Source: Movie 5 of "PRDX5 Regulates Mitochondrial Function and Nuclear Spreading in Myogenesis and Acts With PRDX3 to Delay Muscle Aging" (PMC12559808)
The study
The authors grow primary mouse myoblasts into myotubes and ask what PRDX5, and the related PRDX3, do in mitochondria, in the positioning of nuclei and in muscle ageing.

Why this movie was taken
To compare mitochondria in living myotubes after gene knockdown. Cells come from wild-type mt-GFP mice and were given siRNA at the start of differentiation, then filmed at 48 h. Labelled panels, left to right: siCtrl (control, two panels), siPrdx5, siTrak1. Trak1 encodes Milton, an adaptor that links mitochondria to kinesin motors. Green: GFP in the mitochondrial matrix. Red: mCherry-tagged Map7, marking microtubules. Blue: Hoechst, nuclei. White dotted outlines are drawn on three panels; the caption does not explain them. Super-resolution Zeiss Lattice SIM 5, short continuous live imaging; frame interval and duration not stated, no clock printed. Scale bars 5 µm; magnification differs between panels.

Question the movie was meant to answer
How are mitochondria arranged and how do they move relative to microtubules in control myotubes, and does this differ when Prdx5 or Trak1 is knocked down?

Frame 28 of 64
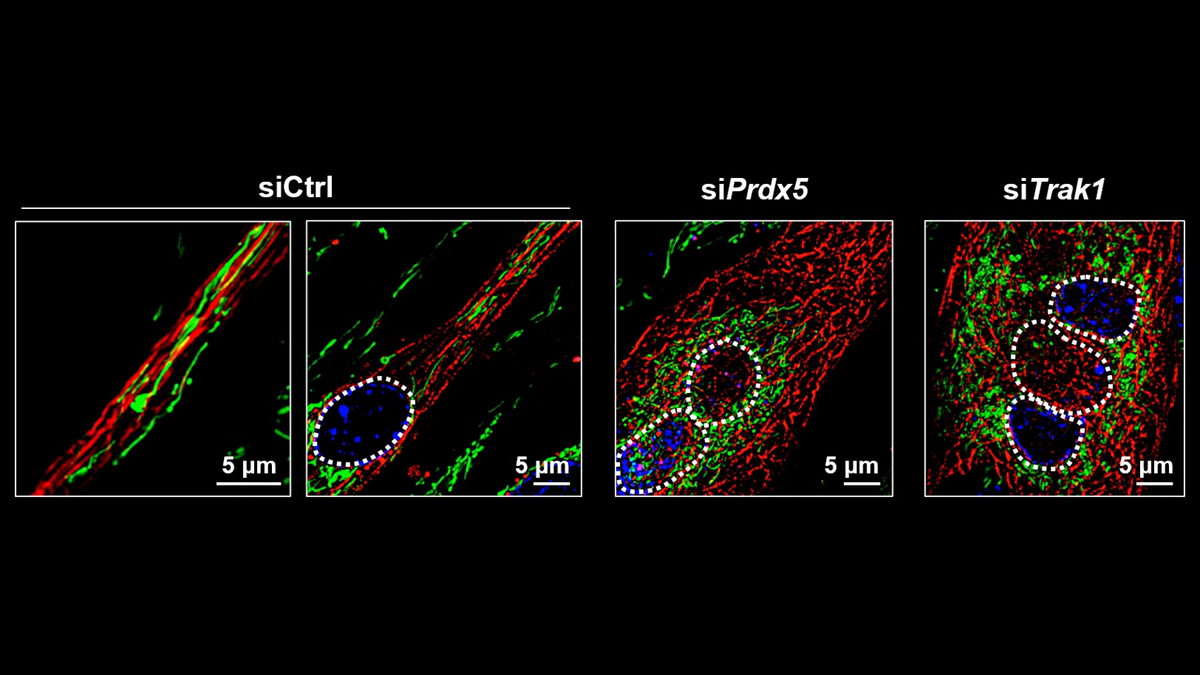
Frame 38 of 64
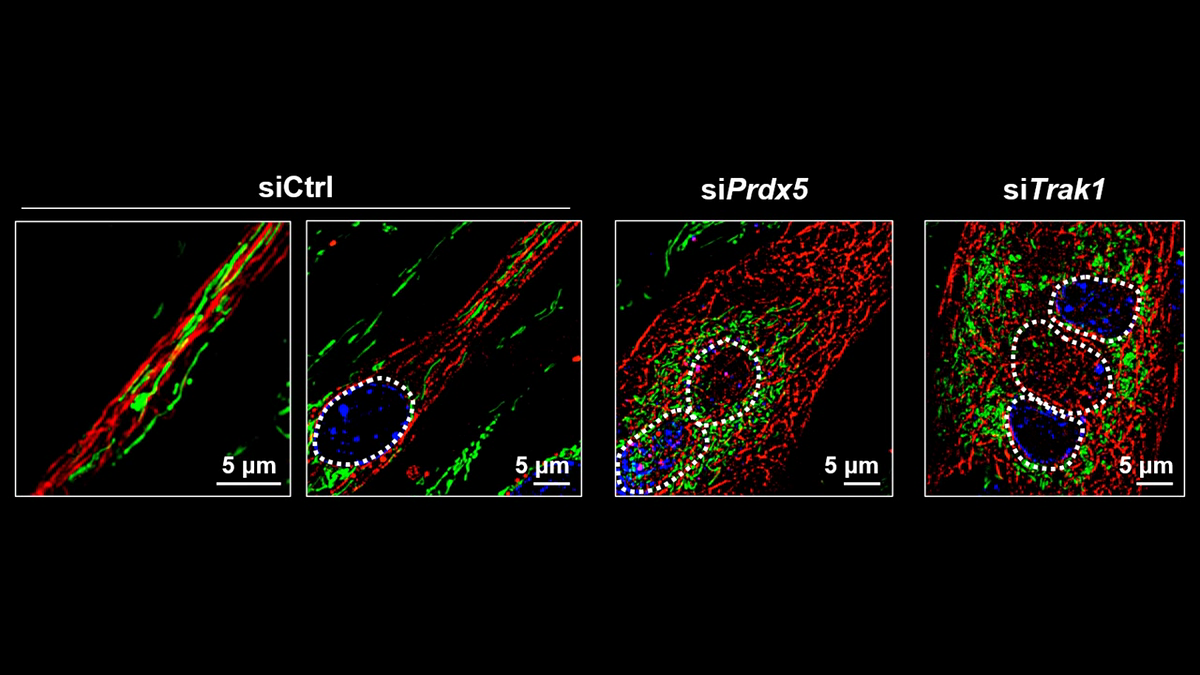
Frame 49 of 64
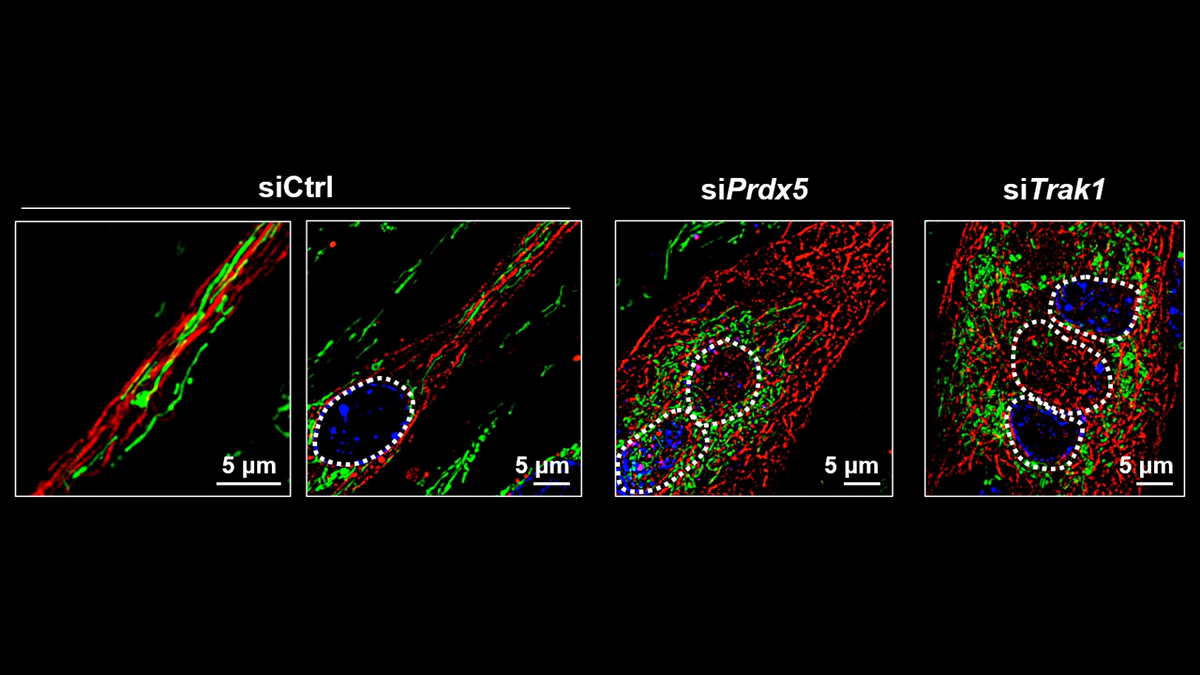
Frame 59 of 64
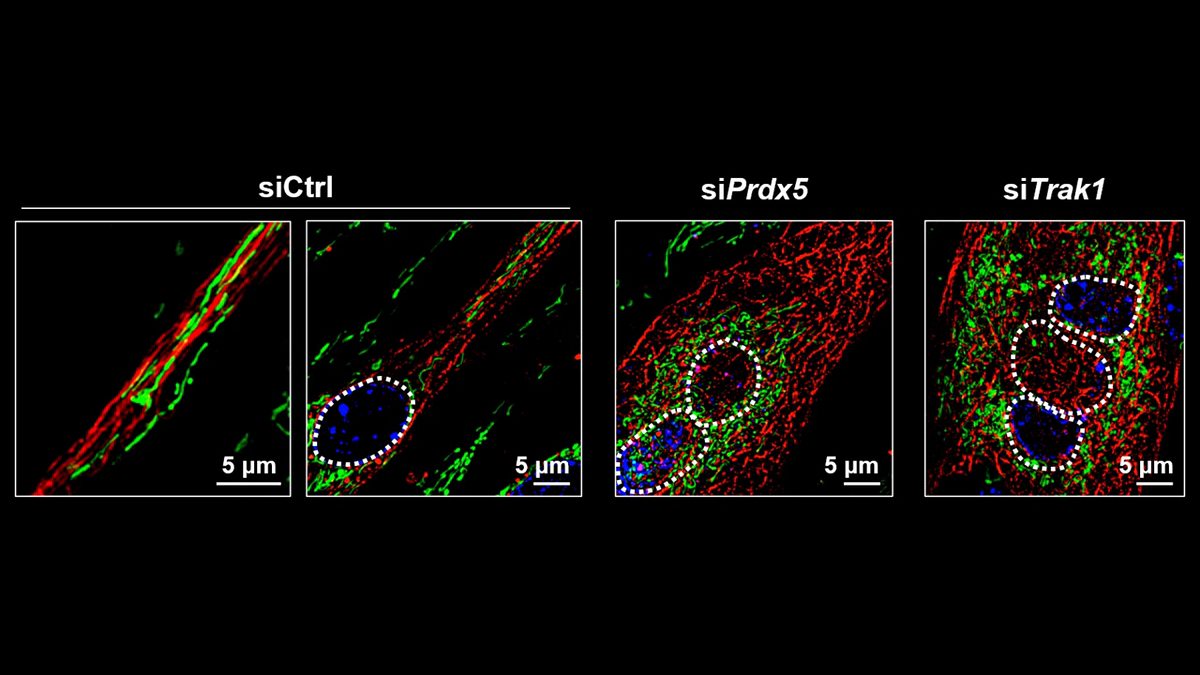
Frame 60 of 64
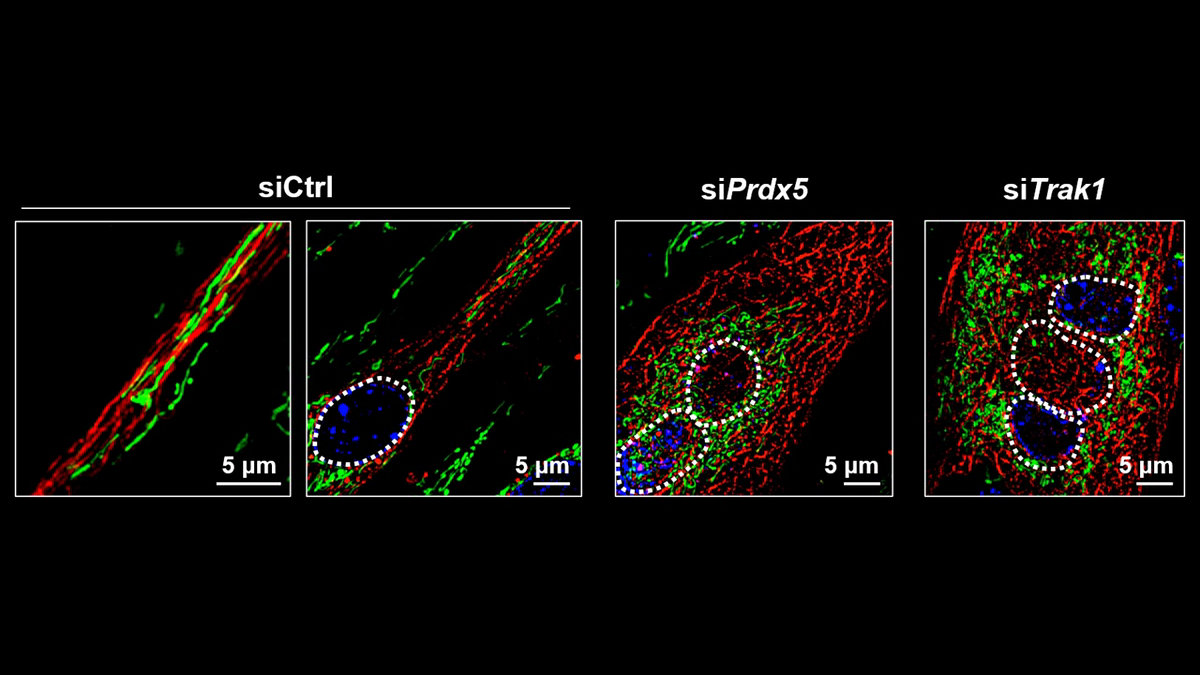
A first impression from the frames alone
Mitochondrion and neighbouring microtubules bend together, as if the process base lost tension. Seen: Map7-marked tracks in the fan between nucleus and process look nearly straight early on and become wavy or kinked in the later images. In the same period the slender mitochondrion goes from a gentle arc to an S while keeping its contour length, and a second short mitochondrion on the opposite side of the fan also stays bowed. The S appears only after the slender mitochondrion has separated from the nuclear edge. Inference: the tracks may be under compression or relaxing and may deform the organelles bound to them, so part of the control 'motility' could be passive and driven by the cytoskeleton. Established: motors or contraction can buckle microtubules, and attached organelles can bend with them. Alternatives are opposing motors on a free tubule, or light-induced relaxation of the cell.

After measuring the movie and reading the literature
One mitochondrion buckles; track bending not shown
In one control muscle cell, one thin mitochondrion folds from an arc into an S as its end near the nucleus moves toward its nearly still far end, and the neighbouring microtubules, which are also fading, cannot be shown to bend with it.

The test this idea needs, tracks following the mitochondrion's shape, came out against it in 3 of 3 late images, with limited power for dim tracks. Inhibitor, tubulin-label and low-light tests cannot be run from this file.

Where one control myotube narrows from its nucleus into a process, microtubules fan out and a slender mitochondrion lies among them. The first reader saw organelle and tracks bend together and proposed slackening.

The mitochondrial part is real, in one organelle of the two named. Its length stays near 6.1-6.4 µm while the distance between its ends falls from about 6.0 to 5.0 µm, mostly between f51 and f54; two thresholds agree. The nuclear-side end moves about 0.9 µm toward a far end that barely moves, and the nucleus shifts about 0.6 px. This is end-on buckling, not drift. Only some 19 of 64 frames are distinct, so the full S is three images. The second mitochondrion bows only slightly.

The microtubule part is weak. Orientational order in the lower fan falls to 0.54-0.62 at f51-f64 while the upper branch holds. Simulated dimming does not reach that; thinning early tracks into beads does, and the lower fan is where the label fades most, to 0.45 of its start. Early tracks were not uniformly straight, and path tortuosity stays within its null.

For co-bending, the lower red fits the earlier arc better than the S in every S image; in the upper half, the S lies beside red that was largely there before. In two of three images the lower S fits its own red a little better than any earlier red, which is weak evidence the other way. A bright implanted track is found almost always, a dim one in only 4 of 15.

So: seen, one tubule shortened end to end and buckled. Untested, what pushed it. Motors or tethers acting on the organelle are my best guess. Local track movement remains possible, since the order drop precedes the S by one image. A slack process base is unlikely.

Other movies cannot test co-bending: Movie 3 is too slow and Movies 2 and 4 lack a microtubule label. One wild-type tubule in Movie 4 also kinks.

The paper's text, Figs 3-5 and supplement legends do not report this. Snake-like mitochondria moving laterally with microtubules are established (PMC10008531), as are unequal end speeds (PMC6013701) and motor-driven microtubule bends (PMC4790857). What is left is one example in a mouse myotube, of low interest.

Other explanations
1. Local track movement deforms the organelle (the reader's reading, narrowed to the lower fan). For: order drop leads the S by one image; lower S fits its own red slightly better than earlier red in 2 of 3 images. Against: arcs fit the late red better in 3 of 3; the order drop lies within the thinning null. Test needed, which came out against or underpowered: track contour following the S. 0.25.

2. Whole process base loses tension, or light-induced relaxation. For: heavy bleaching (panel red to 0.53). Against: upper branch keeps its order, distal process nearly so; nucleus moves under 0.4 µm in all; bent mitochondria in the whole panel did not increase (8 of 23 early, 1 of 21 late). Force and tension were never measured. 0.07.

3. Free tubule fluctuating or relaxing after detachment. For: full S follows separation. Against: S persists 3 images with a directed end shift. 0.18.

Separately, for the red change alone: fading into beads plus loss of the right-edge track, which leaves a mix of orientations. For: strongest fading is exactly in the lower fan, and the thinning null covers the values. Against: the simple dimming null does not reach them. About 0.65; it cannot produce the green S.

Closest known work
Nearest, PMC10008531 (opened): Xenopus melanocytes; rod-, smile- and snake-like mitochondria, curvature fluctuations slowed by nocodazole, lateral motion of mitochondria correlated with neighbouring microtubules. Same: S-like shapes, tracks passing motion to organelles. Differs: many organelles with direct co-tracking; here one event and co-bending not shown. Left as new: only a single example in a mouse myotube.

PMC6013701 (opened): rod-like mitochondria shorten in retrograde runs because the rear tip outpaces the leading tip. Same: unequal end speeds. Differs: theirs shorten; this one buckles at near-constant length, polarity unknown.

PMC4790857 (opened): dynein bends microtubules against transient pinning points in LLC-PK1 cells. Same: local motor-driven bends. Differs: no mitochondria in the passages read.

PMC11697242 (abstract only): microtubules bend and buckle in fibroblasts. PMC10011603 (abstract only): MAP7 is a kinesin-1 cofactor; Map7 is the overexpressed marker here.

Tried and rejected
My own earlier point that lower fan and upper branch fade alike is withdrawn: the lower fan fades more (0.45 against 0.67 in the upper right fan). Red path tortuosity: paths jump as tracks fade. Order at fixed intensity: confounded by fading, replaced by fixed pixel count, then given region-specific nulls, which disagree. Whole-contour match: ambiguous, repeated by halves and per image with bright and dim implants. Panel-wide count of bent mitochondria: fell rather than rose, but mixes neighbouring cells and branches. First Movie 4 crop missed the panels, repeated. Could not be run: inhibitors, tubulin label, lower light dose, raw data.

